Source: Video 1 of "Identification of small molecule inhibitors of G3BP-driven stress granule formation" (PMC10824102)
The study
The authors designed small molecules that mimic a viral peptide (nsP3) and bind a pocket in the NTF2L domain of the RNA-binding proteins G3BP1/2. They test what these compounds do to stress granules, which are cytoplasmic assemblies of RNA and protein, in cultured cells under different stresses.

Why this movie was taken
It is the dose series for one compound, G3Ia, given before oxidative stress. Human U2OS cells stably express G3BP1-GFP (green), which reports where G3BP1, a stress granule protein, is located. Four panels, left to right, show separate fields preincubated for 20 min with 0 (DMSO vehicle), 5, 20 or 50 µM G3Ia, as labelled. All then received 500 µM sodium arsenite, with compound or DMSO still present. Live spinning-disk confocal imaging (60× oil objective) began immediately after arsenite was added, one image per minute; the printed clock runs from 0 to 30 min. No scale bar is visible.

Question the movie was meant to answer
Does preincubation with G3Ia change how G3BP1-GFP is distributed in cells during arsenite stress, and does this depend on dose?

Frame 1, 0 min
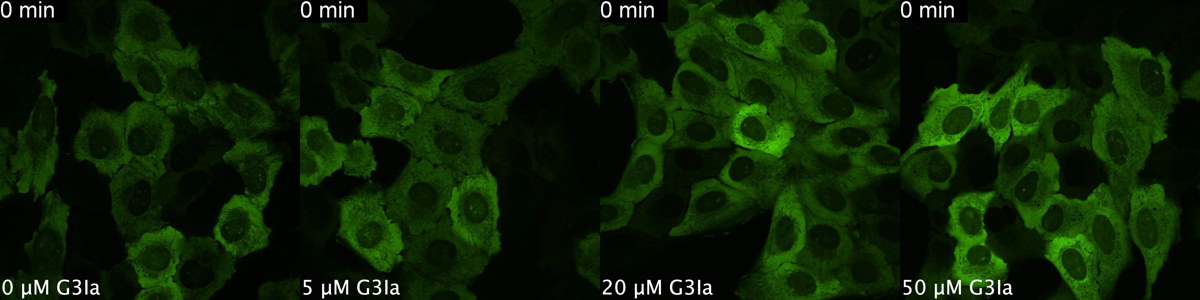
G3BP1 is still dispersed through the cytoplasm in all four fields: G3BP1-GFP fills the cell bodies, stays weak in the nuclei and forms no cytoplasmic granules. At this resolution, then, 20 minutes of G3Ia alone, even at 50 µM, has neither triggered assembly nor obviously relocated the protein. The close-up at 50 µM shows only small dark gaps, probably vesicles or other organelles that exclude G3BP1, and a few faint nuclear specks that are not stress granules. Brightness differs between neighbouring cells, probably because they express different amounts of the reporter; this matters because condensation depends on concentration.

From other work, G3BP1 dimerises through its NTF2L domain and binds RNA through its C-terminal regions. Arsenite activates the kinase HRI, which phosphorylates eIF2α and stalls translation initiation. Ribosomes run off, and the exposed mRNA lets G3BP1 dimers crosslink it into a condensed network. A pocket on NTF2L also docks partners such as Caprin1, USP10 and UBAP2L, which tune that network; viral nsP3 occupies the same pocket.

G3Ia should compete for this site. The experiment asks whether blocking it keeps G3BP1 dispersed once arsenite acts, and at what dose; the vehicle cells show what unhindered G3BP1 does.

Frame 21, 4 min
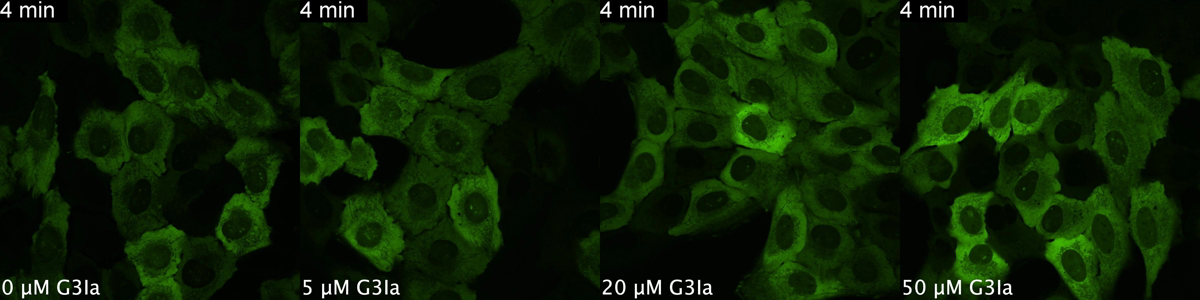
G3BP1 has not condensed in any field four minutes after arsenite: G3BP1-GFP remains spread through the cytoplasm at every dose, with no lasting cytoplasmic granules. Because the vehicle cells have not responded either, the dispersed protein in treated cells cannot yet be credited to G3Ia.

The cells are probably in a hidden lag. Arsenite must enter and disturb protein homeostasis enough to activate HRI, and phosphorylated eIF2α must build up until initiation falls. Ribosomes already on mRNAs then need time, typically minutes, to finish translating. Until enough RNA is exposed, G3BP1 stays below its threshold for forming a network, even in the brightest cells. None of these upstream steps is visible with this reporter.

In the 5 µM cells, faint nuclear specks and small G3BP1-free gaps in the cytoplasm persist, so neither marks the onset of granule assembly. The cells stay spread, their ruffled edges shifting only slightly, with no sign of acute damage.

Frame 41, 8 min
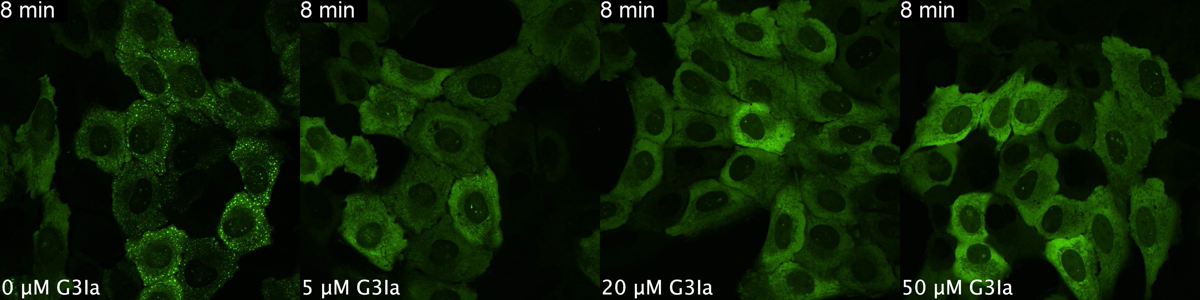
In the vehicle cells, G3BP1 has now crossed its condensation threshold. G3BP1-GFP was still essentially diffuse at 6 min, gathered into fine cytoplasmic puncta in a few cells at 7 min, and formed many small granules in most cells by 8 min. Such a sharp onset after a quiet lag fits a threshold process: as polysomes empty, exposed mRNA probably becomes abundant enough for G3BP1 dimers to crosslink it at many sites at once. The granules are numerous and scattered, as expected of early nucleation before much fusion. Neighbours differ by a minute or so, and the elongated cells at the field's edge remain diffuse, perhaps because of differences in G3BP1 level or translation shutdown.

At 5, 20 and 50 µM G3Ia, G3BP1 stays dispersed, even in very bright cells, so low reporter expression is an unlikely explanation. This is the first evidence that the compound at least delays assembly. Occupying the NTF2L pocket could weaken the network, but reduced arsenite signalling is not excluded here. The doses are not yet distinguishable.

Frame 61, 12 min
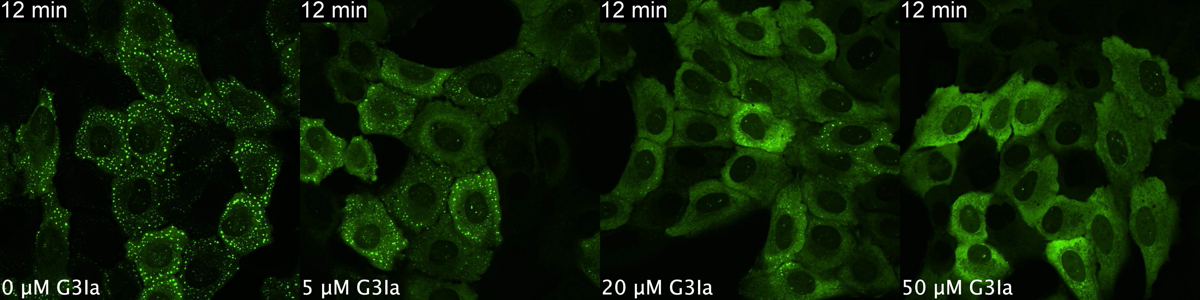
G3BP1 is now condensing at 5 and 20 µM G3Ia too, but later and less completely than in vehicle, so the compound has raised or delayed the threshold rather than abolished assembly. At 5 µM, fine cytoplasmic puncta emerge from about 9 min and sharpen in several cells. At 20 µM, they begin in one cell at 9 min and appear in a few neighbours by 11-12 min, while most cells stay diffuse. At 50 µM, G3BP1 remains essentially dispersed. A graded dose effect is emerging.

The first 20 µM cell to respond is only moderately bright, and the brightest neighbour shows puncta only at 11-12 min, so reporter level alone does not set the timing; translation shutdown or endogenous G3BP1 probably also varies. The granules show that arsenite signalling is not fully blocked at 5 or 20 µM, though slowed signalling remains possible.

In vehicle, the late elongated cells have now condensed G3BP1. Granules elsewhere are larger and brighter against dimmer cytoplasm, consistent with continued recruitment and probably some fusion.

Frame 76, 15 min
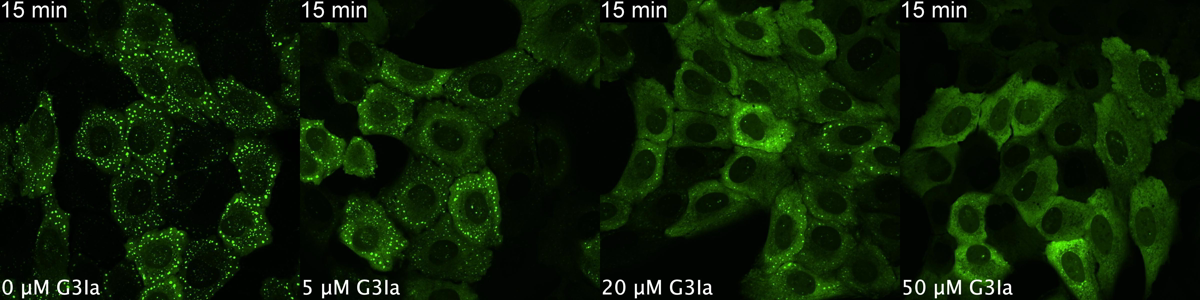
G3BP1 assembly is spreading from cell to cell at the lower doses, which points to a delayed threshold rather than a permanently resistant group of cells. At 5 µM, most cells now carry cytoplasmic granules, and the central cell that was largely diffuse at 12 min has begun to form fine ones. At 20 µM, puncta have spread beyond the early responders to many neighbours, the brightest cell included, but they remain small in a bright diffuse background, so much G3BP1 is still outside granules. Rising free mRNA is probably overcoming a network weakened by G3Ia.

At 50 µM, G3BP1 remains overwhelmingly dispersed, but it is not completely inert: from about 13-14 min a few faint cytoplasmic specks appear in one bright, compact cell and near the margin or nucleus of two flatter cells, perhaps the first small assemblies. The field dims at 15 min, nuclei included, so this does not indicate recruitment into granules.

In vehicle, granules continue to coarsen and stand out against dimmer cytoplasm. Growth now dominates over new nucleation, probably by recruitment and fusion, though individual fusions cannot be followed at one image per minute.

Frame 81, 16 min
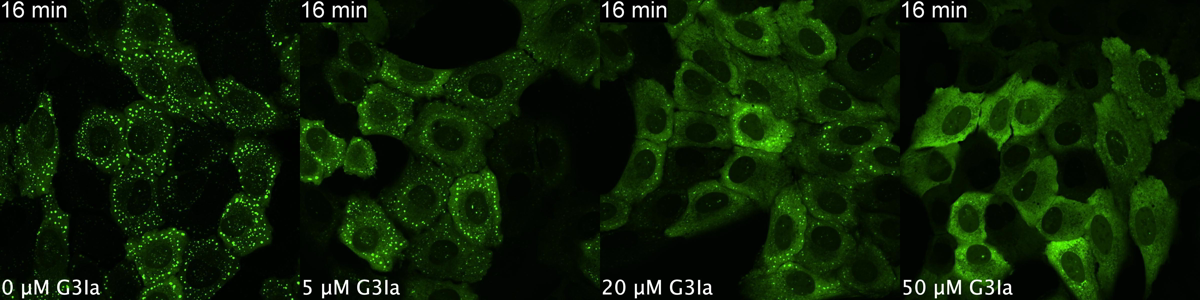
At 50 µM G3Ia, G3BP1 is still held almost entirely in the dispersed state, at twice the lag after which most vehicle cells had formed granules, yet small assemblies are emerging in several cells. Fine cytoplasmic specks persist in the compact cell, line parts of the margin of a flat, moderately bright cell and sit beside the nucleus of its neighbour, while other cells keep smooth cytoplasm broken only by organelle-sized gaps. The whole field regains its earlier brightness this minute, nuclei included, so some of the added clarity is probably a focus or illumination effect; the specks' presence before the one-minute dip argues that they are real.

A few G3BP1-RNA clusters can therefore probably nucleate even with most NTF2L pockets occupied, but lack the crosslinks to spread into a network. Weaker translation shutdown at this dose would look the same.

Elsewhere, G3BP1 changes little: vehicle granules remain prominent, and those at 5 and 20 µM remain finer, amid more diffuse protein.

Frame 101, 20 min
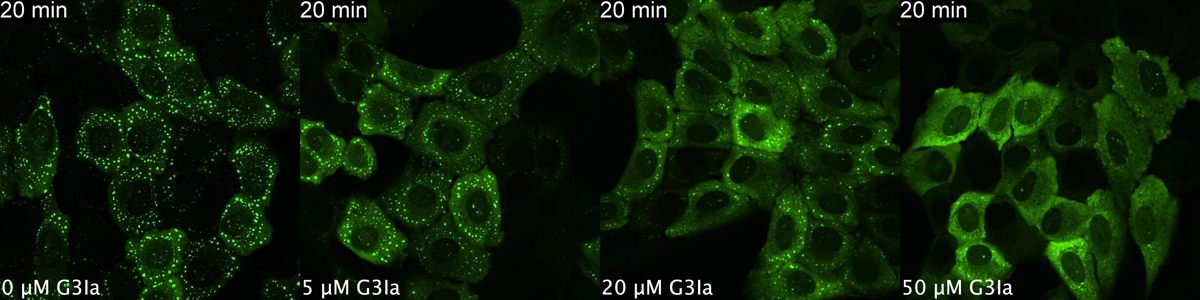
At 5 and 20 µM G3Ia, G3BP1 has moved from spreading nucleation into slow granule growth. In the 5 µM close-up, cells that already had puncta keep many separate granules, which become modestly larger and clearer over four minutes, with no abrupt new wave. At 20 µM, puncta sharpen in many cells but remain finer than in vehicle.

G3BP1 between granules has fallen by about a quarter from its pre-granule level in vehicle, but only by about a tenth or less at 5 µM and about 5% at 20 µM, in cytoplasm of similar starting brightness. Assembly under G3Ia has therefore drawn in less of the protein, and higher reporter expression is an unlikely explanation. G3Ia-occupied dimers probably join the network less readily, raising the concentration that stays dissolved; limited free mRNA could also contribute.

At 50 µM, G3BP1 stays overwhelmingly dispersed while tiny cytoplasmic specks slowly become more numerous in several cells. Specks already present in some nuclei have also brightened; their identity is unknown and they are not stress granules. Vehicle granules change little although much diffuse G3BP1 remains, so assembly has probably reached a balance rather than exhausted its supply.

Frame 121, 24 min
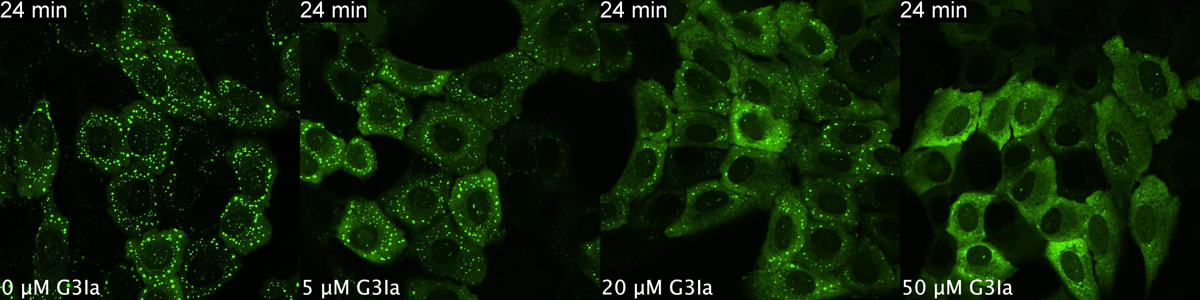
G3BP1 appears close to a dose-specific balance between granules and dispersed protein, with only slow coarsening left. In the 5 µM close-up, the same cells keep many small, separate granules from 20 to 24 min. Some become slightly larger, but the brightest cell still holds abundant diffuse G3BP1 between them. At 20 µM, granules now occur in nearly every cell and are still growing slowly, although the brightest cell remains mostly diffuse and a cell beside it has few.

This near-plateau suggests that G3Ia does more than postpone assembly. Vehicle granules neared full size within about eight minutes of onset; 5 µM cells, which began about two minutes later, have had some fifteen minutes yet retain more of their diffuse G3BP1. Weaker crosslinking by drug-bound dimers would leave more G3BP1 dissolved, though very slow growth or incomplete translation shutdown could look similar over four minutes.

At 50 µM, G3BP1 stays mostly dispersed, but fine puncta are now scattered through many cells, along margins, around nuclei and even in dim cells. Assembly is strongly limited at this dose, not abolished. Vehicle granules persist with little change.

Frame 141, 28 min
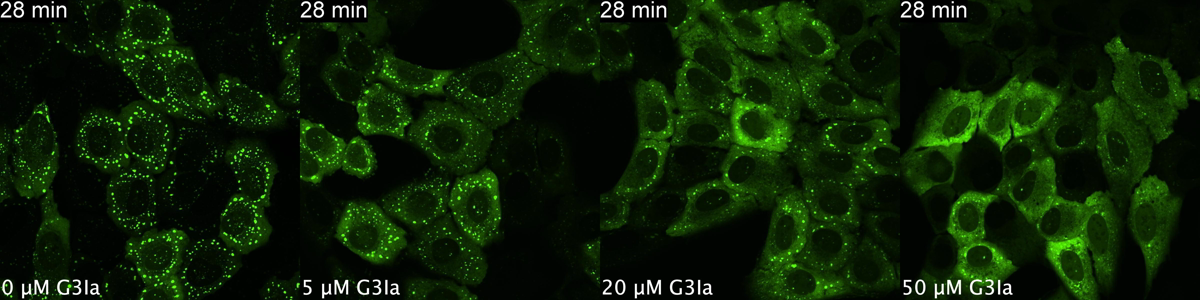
At 50 µM G3Ia, G3BP1 gathers into tiny clusters that do not grow into a granule network. In the close-up, fine cytoplasmic puncta are scattered through several cells, including a dim one with specks around its nucleus. From 24 to 28 min they persist, perhaps slightly more numerous but without clear enlargement, and the surrounding cytoplasm keeps its abundant diffuse G3BP1. The high dose therefore probably limits network growth more than it prevents every nucleation event, although weaker translation shutdown remains possible. Nuclear specks are separate: they were there at the start, have brightened in some cells during stress, and are not stress granules.

At 5 µM, granules and diffuse protein coexist almost unchanged, while 20 µM granules still grow slightly. One 5 µM cell retracts from its neighbours, opening a gap and bringing its granules closer together.

Vehicle granules persist in most cells. One elongated late responder loses granules from one end from 26 min: that cytoplasm turns smooth and its diffuse G3BP1 brightens, while its nuclear specks stay sharp and granules along the opposite margin remain. A whole-cell focus shift is therefore unlikely; local dissolution or granules leaving the focal plane could explain it.

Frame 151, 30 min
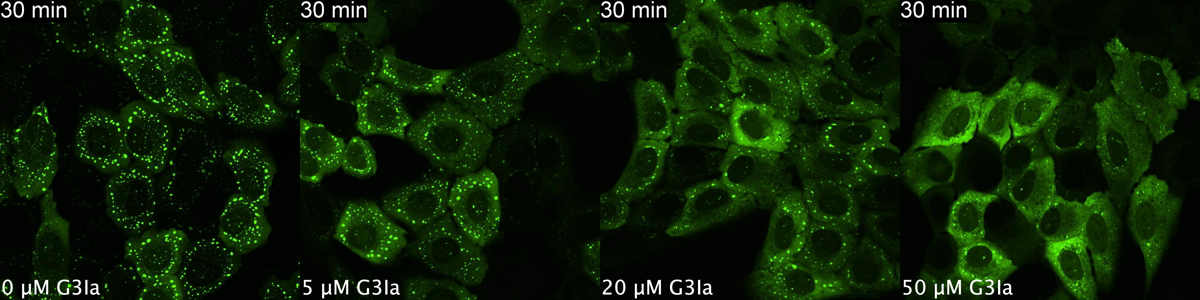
G3BP1 ends the half hour in a different granule-to-dispersed balance at each dose, and the last two minutes barely move it. In the 5 µM close-up, the same cells keep their many separate granules; these shift slightly as the retracted cell stays narrow, but no clear fusion or new wave of assembly appears, and diffuse G3BP1 remains between them. Granules at 20 µM stay finer, and at 50 µM tiny clusters in many cells still sit in richly diffuse cytoplasm. Vehicle cells keep prominent granules in cytoplasm that has lost about a quarter of its diffuse signal, against about a tenth or less in treated fields; the smoother elongated cell has not regained its lost granules.

So G3Ia given beforehand delays and limits G3BP1 condensation in a dose-dependent way, most simply because occupied NTF2L pockets weaken the network. These fields cannot show whether eIF2α phosphorylation and translation shutdown were equal at every dose, or whether 50 µM would yield to longer stress.

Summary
G3BP1 dimers condense by crosslinking mRNA. In other work, arsenite exposes that mRNA by activating HRI, which phosphorylates eIF2α and stalls initiation; this movie reports only G3BP1's location. At 0 min, after 20 min of preincubation, G3BP1 was dispersed at every dose. After a quiet lag, vehicle cells formed puncta from 7 min and many granules by 8 min, then enlarged them until about 16 min while diffuse signal between them fell by about a quarter. This fits a sharp threshold followed by recruitment and probably some fusion. With 5 and 20 µM G3Ia, puncta emerged from about 9 min, spread between cells through 15-16 min and grew slowly. By 24-30 min, granules coexisted with abundant diffuse G3BP1, in a near-plateau at 5 µM and with slight continuing growth at 20 µM. At 50 µM, G3BP1 stayed mostly dispersed, but tiny clusters appeared from about 13-16 min in several cells and slowly became more numerous. G3Ia probably occupies the NTF2L pocket, raising the threshold and leaving more G3BP1 dissolved; other work reports that it binds there and blocks partners such as Caprin1 (PMC13036192).

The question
Yes: G3Ia preincubation keeps more G3BP1 dispersed during arsenite stress, and the effect increases with dose. At 8 min, most vehicle cells have granules and treated cells do not. At 16 min, granules at 5 and 20 µM are finer amid more diffuse protein, while 50 µM has only scattered specks. At 30 min, high-contrast puncta above the starting level number roughly 390, 250, 170 and 60 per field from 0 to 50 µM, although 5 and 20 µM overlap cell by cell. In cytoplasm of similar starting brightness, diffuse signal falls by about a quarter in vehicle but by about a tenth or less with G3Ia, so reporter level is an unlikely cause. The movie answers clearly for distribution, but only partly for dose dependence, with one field per dose. It does not show mechanism: pocket binding, equal translation shutdown and other stress granule components were not measured. In the paper's companion movies, the inactive enantiomer leaves early granule formation intact at every dose, and G3Ia added after arsenite disperses most existing granules within minutes while its enantiomer does not. Both favour a specific action on the granule network over a general chemical effect.

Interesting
1. At 20 µM, a moderately bright cell condensed G3BP1 at 9 min, two to three minutes before its brightest neighbour, which stayed mostly diffuse to the end. Translation shutdown, endogenous G3BP or the ratio of G3BP1 to RNA may set each cell's threshold. Moderately sure of the pattern; unsure of the cause. Test: track single-cell onset against reporter level, then stain the same cells for phospho-eIF2α and puromycin incorporation.

2. Tiny clusters at 50 µM emerged from about 13-16 min and multiplied slowly without becoming large granules, perhaps because nucleation survives while network extension fails. Moderately confident that they form; low confidence in the cause, because their size is near the detection limit. Test: higher-resolution z-stacks with poly(A) RNA and a second granule marker, plus washout to see whether they grow.

3. An elongated vehicle cell condensed late, then lost granules from one end from 26 min as that cytoplasm grew smoother and brighter, while its nuclear specks stayed sharp. The granules may have dissolved locally or left the focal plane. Low confidence, one cell. Test: z-stacks over longer stress with a translation reporter.

